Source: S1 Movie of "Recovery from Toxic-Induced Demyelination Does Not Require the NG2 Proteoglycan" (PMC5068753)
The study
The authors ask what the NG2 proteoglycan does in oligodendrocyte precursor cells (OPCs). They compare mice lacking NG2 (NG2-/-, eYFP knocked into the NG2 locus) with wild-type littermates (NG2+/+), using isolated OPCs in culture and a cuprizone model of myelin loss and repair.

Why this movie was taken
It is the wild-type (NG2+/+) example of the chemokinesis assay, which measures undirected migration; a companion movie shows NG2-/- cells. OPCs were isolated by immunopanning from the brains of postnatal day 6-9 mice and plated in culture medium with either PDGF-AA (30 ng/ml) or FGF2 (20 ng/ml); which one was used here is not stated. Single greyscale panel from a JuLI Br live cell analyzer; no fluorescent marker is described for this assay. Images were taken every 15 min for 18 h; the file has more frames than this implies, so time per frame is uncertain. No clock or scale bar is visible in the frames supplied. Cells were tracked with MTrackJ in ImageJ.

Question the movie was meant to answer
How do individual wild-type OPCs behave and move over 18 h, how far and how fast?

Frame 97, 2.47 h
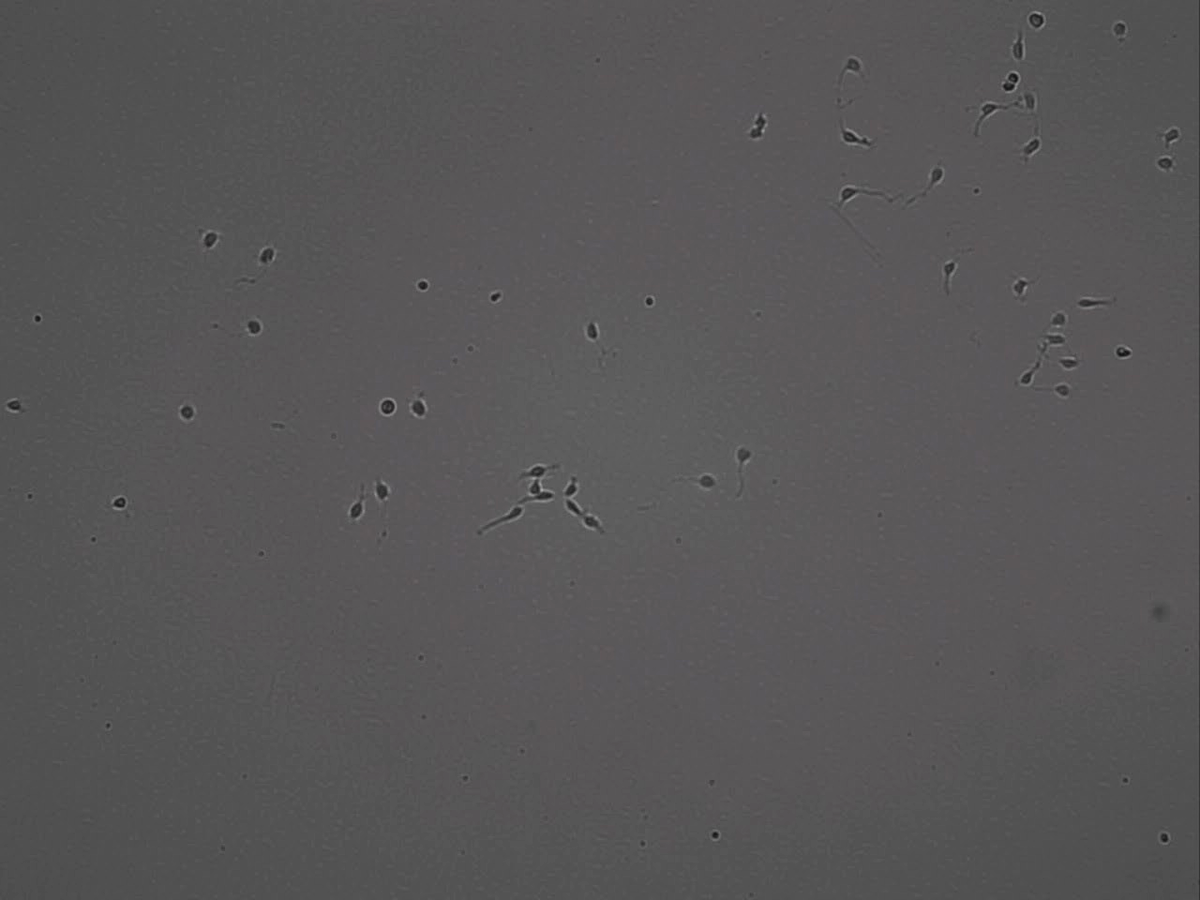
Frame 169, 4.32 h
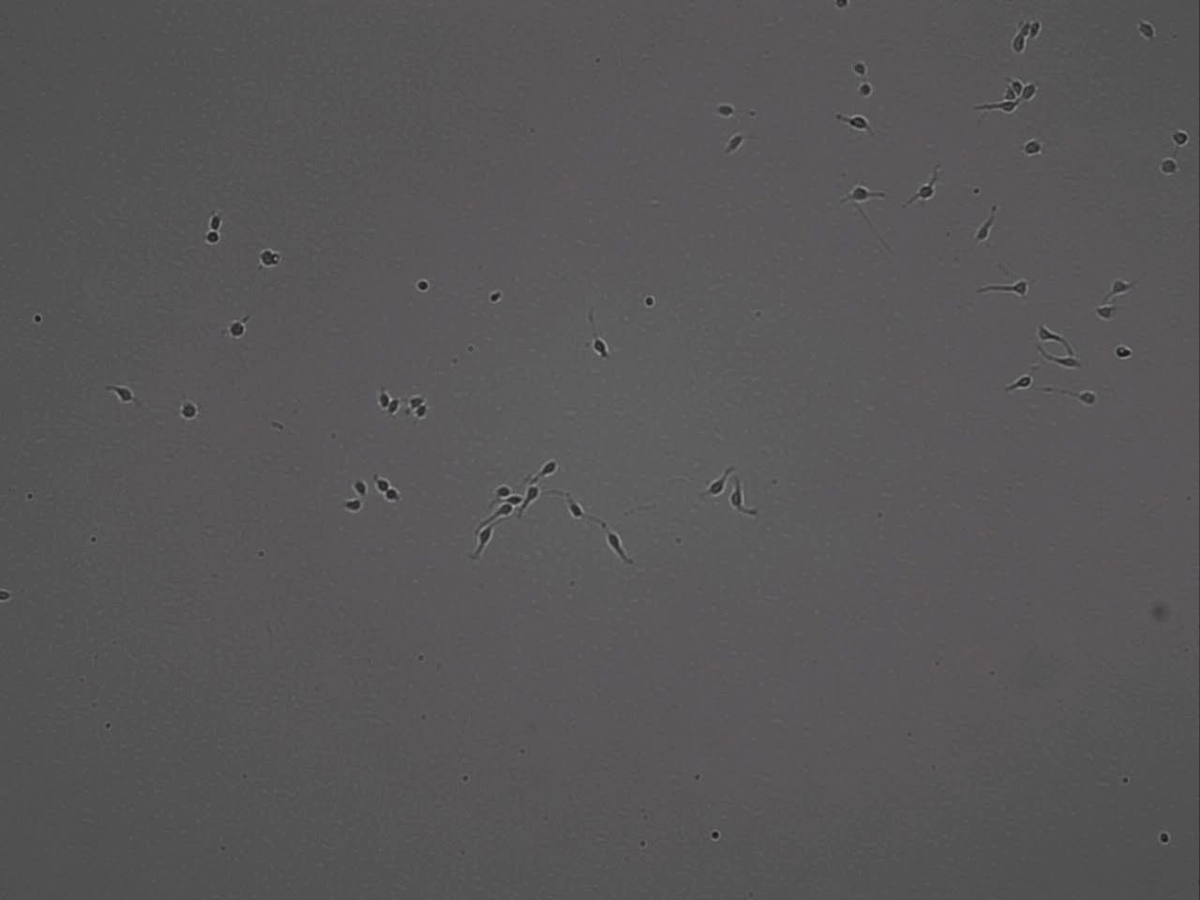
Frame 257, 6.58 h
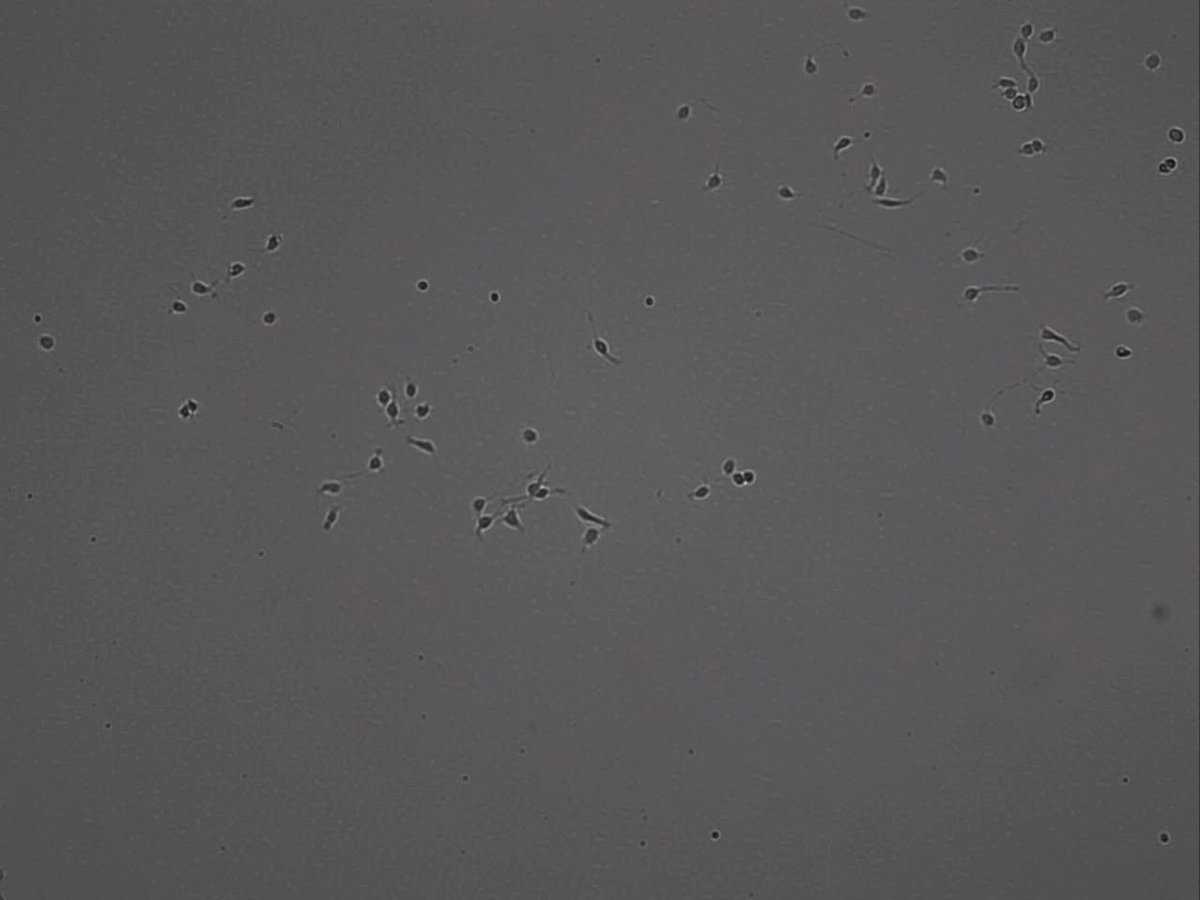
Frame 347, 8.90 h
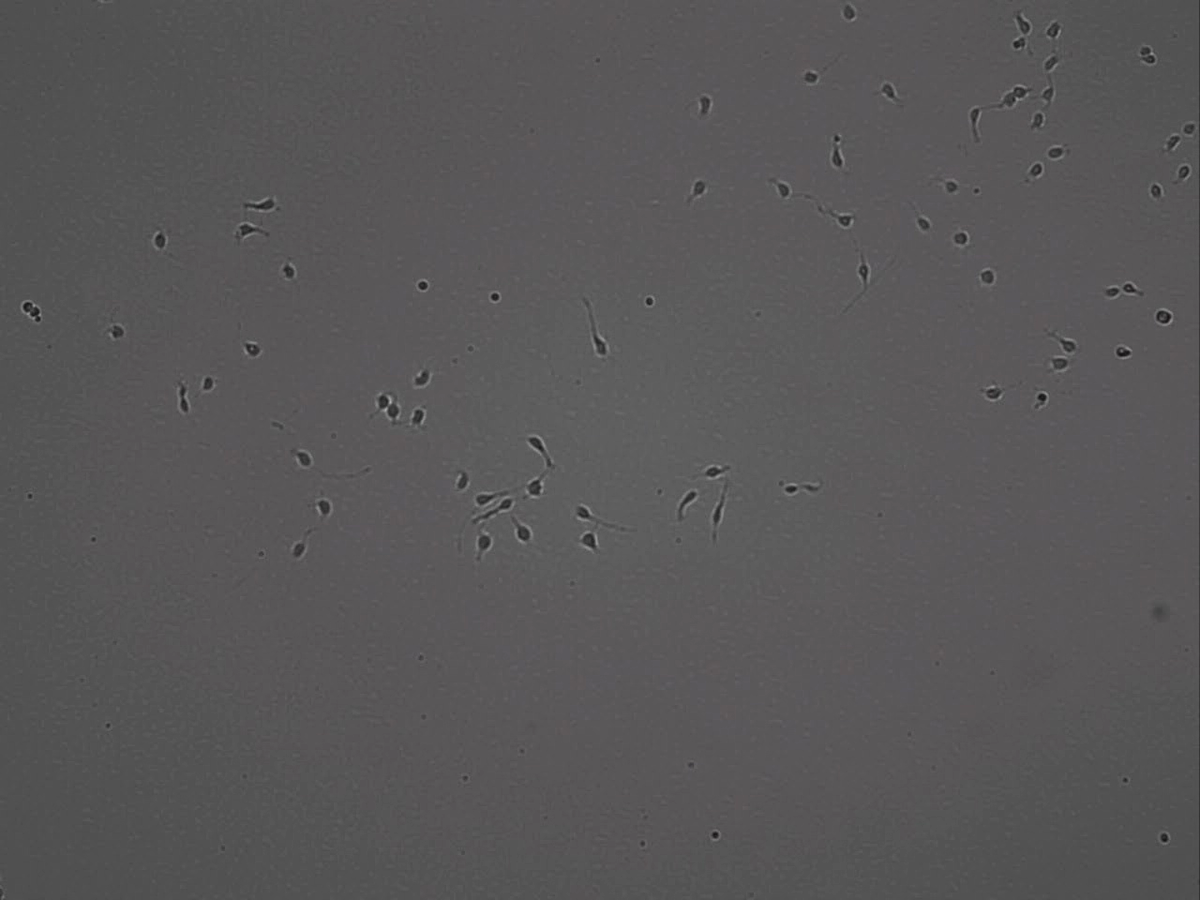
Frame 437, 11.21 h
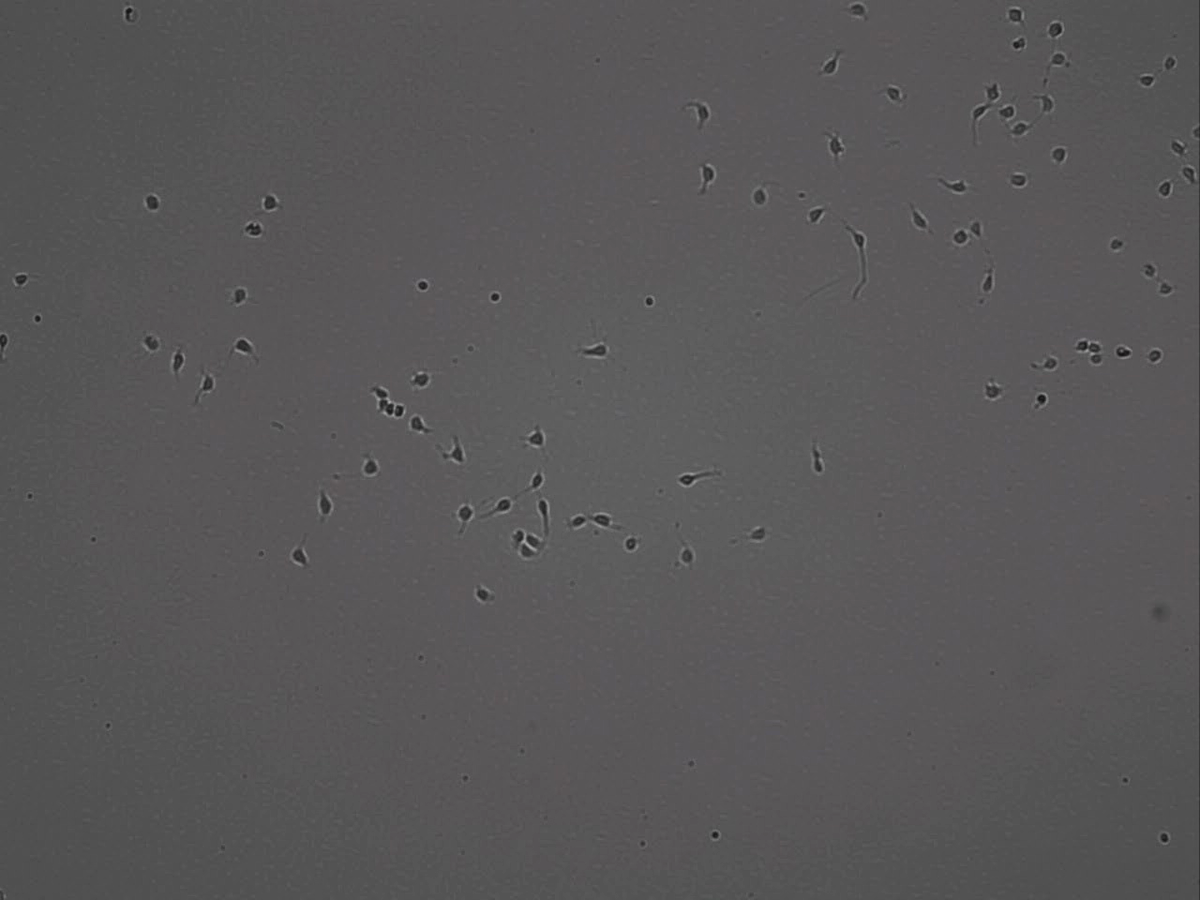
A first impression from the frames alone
A daughter rebuilds a process along its mother's old process track, then its soma moves out to the mother's former tip. Seen: before mitosis (frames 221-241) the mother is stretched sideways with a long process. She becomes two spheres lying side by side on the same axis (257-261). By frame 281 a daughter again has a process on that axis, reaching about where the mother's tip was. By frame 301 a soma stands near that spot. Inference: mitosis may not erase polarity. Retraction fibres, adhesive residue or a thin retained process could give the daughter a ready-made path. Established: in other adherent cells, retraction fibres guide spindle orientation and respreading. This would make migration direction partly inherited, which the background does not consider. It is one case, and chance re-use of an axis is possible.

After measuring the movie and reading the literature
Newborn glial precursors retrace their mother's process
In two films of cultured glial precursor cells, a daughter reached the spot where its mother's longest arm had ended in 21 of 32 divisions of long-armed cells, well above chance, although cells that do not divide also return to old arm tips, less often.

Two limits come first. The cause cannot be tested on these movies. And the control for division came out mixed: cells that do not divide also return to a withdrawn process tip more than chance, though less often than daughters do.

The reported sequence is real. In the wild-type movie the right-hand cell has one long process, rounds up at frames 247-251 and cleaves along nearly the same axis. From frame 271 a daughter grows a process that overlays the vanished one. Contrast on that line goes from -17 grey levels to zero and back to -27. The soma then moves 34 px and is within 3-4 px of the old tip by frames 287-291.

Across both movies I measured 43 divisions. Among 32 mothers with long processes, a daughter reached the tip in 21, against 14% at rotated positions; 11 were missed. Shared division axis is not enough to explain it: the mirrored tip was reached in 3/21, the true tip in 14/21. Excluding contact events post hoc left 16/25. Two clean curved paths were followed and one three-armed mother was rebuilt arm by arm. Two secondary measures are weaker: alignment of cleavage and first-process angle are significant when pooled but not in the wild-type movie alone.

Non-dividing cells returned in 96/222 cases without filtering. With the old track clear, it was 21/72 against 20/30 for divisions; at the longest gaps the difference is not significant (5/14 vs 5/42). Two daughters also give two chances. So division does not erase process tracks, but track reuse may be a general habit of these cells rather than a special inheritance.

The NG2-/- movie shows the same rate (14/21; wild type 7/11), so NG2 is not needed, with one field per genotype.

What carries the memory is unseen. No thread is visible in the index case, and the pooled residual is too faint to trust. Fibres below resolution, adhesion or matrix residue and cell-intrinsic memory remain possible. Migration direction was followed to the tip for one soma only.

The source paper reports distance and speed for this assay; all four figures and the searched text lack division geometry. The general principle is published: daughters respread along retraction fibres into the mother's footprint (PMC7614879). What is left is a case in migratory glial precursors, with and without NG2: a new case of a known kind.

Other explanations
1. General reuse of old process tracks, unrelated to mitosis (25% as the whole explanation): for, non-dividing returns 96/222 unfiltered and 21/72 with a clear track, both above rotation; against, dividing is higher (20/30). The comparison is not perfectly matched: two daughters give two chances, frame sampling differs (2 vs 4), and at the longest gaps the difference is not significant (5/14 vs 5/42).
2. Only the cleavage axis is inherited and sisters separate along it (10%): for, pooled median 26 deg; against, 14/21 true vs 3/21 mirrored, and S1 alone shows no significant alignment.
3. Chance (5% for the population; about 15% for the index case, rotation rank 0.02): against, rotation and mirror controls.
4. Artefact of drift, stale MPEG blocks or neighbours (3%): against, drift at most 0.1 px, contrast falls to zero in between, effect survives exclusion (16/25).
5. Process retained rather than rebuilt in the index case (5%): against, zero contrast at 249-269. Thinner than the resolution cannot be excluded.

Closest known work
Nearest: PMC7614879 (opened in passages; MCF10A). It states that daughters respread along retraction fibres to reoccupy the mother's footprint, and measures it. Same: footprint reuse after rounding. Left as new: slender migratory glial precursors, the soma moving to the old tip, the same in NG2-/- cells, and a non-dividing comparison.
PMC4931277 (opened in passages; zebrafish V2): shape memory biases daughter fate without retraction fibres; fate, not process path.
PMC7619237 (opened in passages): elongated cells keep their shape through mitosis; here cells round fully.
PMC7521479, PMC4910015 (abstracts only): spindle follows interphase axis or adhesion geometry.
PMC10553821 (opened, only the abstract returned): newborn mesenchymal cells migrate fast, division plane follows tension.
PMC6104045 (opened) and PMC3648797 (opened): OPC division/NG2 trafficking and OPC migration; no process retracing in the returned passages.

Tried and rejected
Visible thread: not found in the index case (z -0.7 to 1.1 at frames 249-269); stack borderline. NG2 dependence: rejected. Drift: rejected. Mitosis-only retracing: rejected, since non-dividing cells also return above chance. The unfiltered control (96/222) was tightened because it counted incomplete retractions; even some tightened hits, seen in the a check montage, are trailing tails or visible neighbouring cells, so 21/72 is approximate. First-process angle is weak evidence because sister bridges give values near 180 deg. One script failed on frame parity (rerun as 17) and one gave no output (rerun as 42).

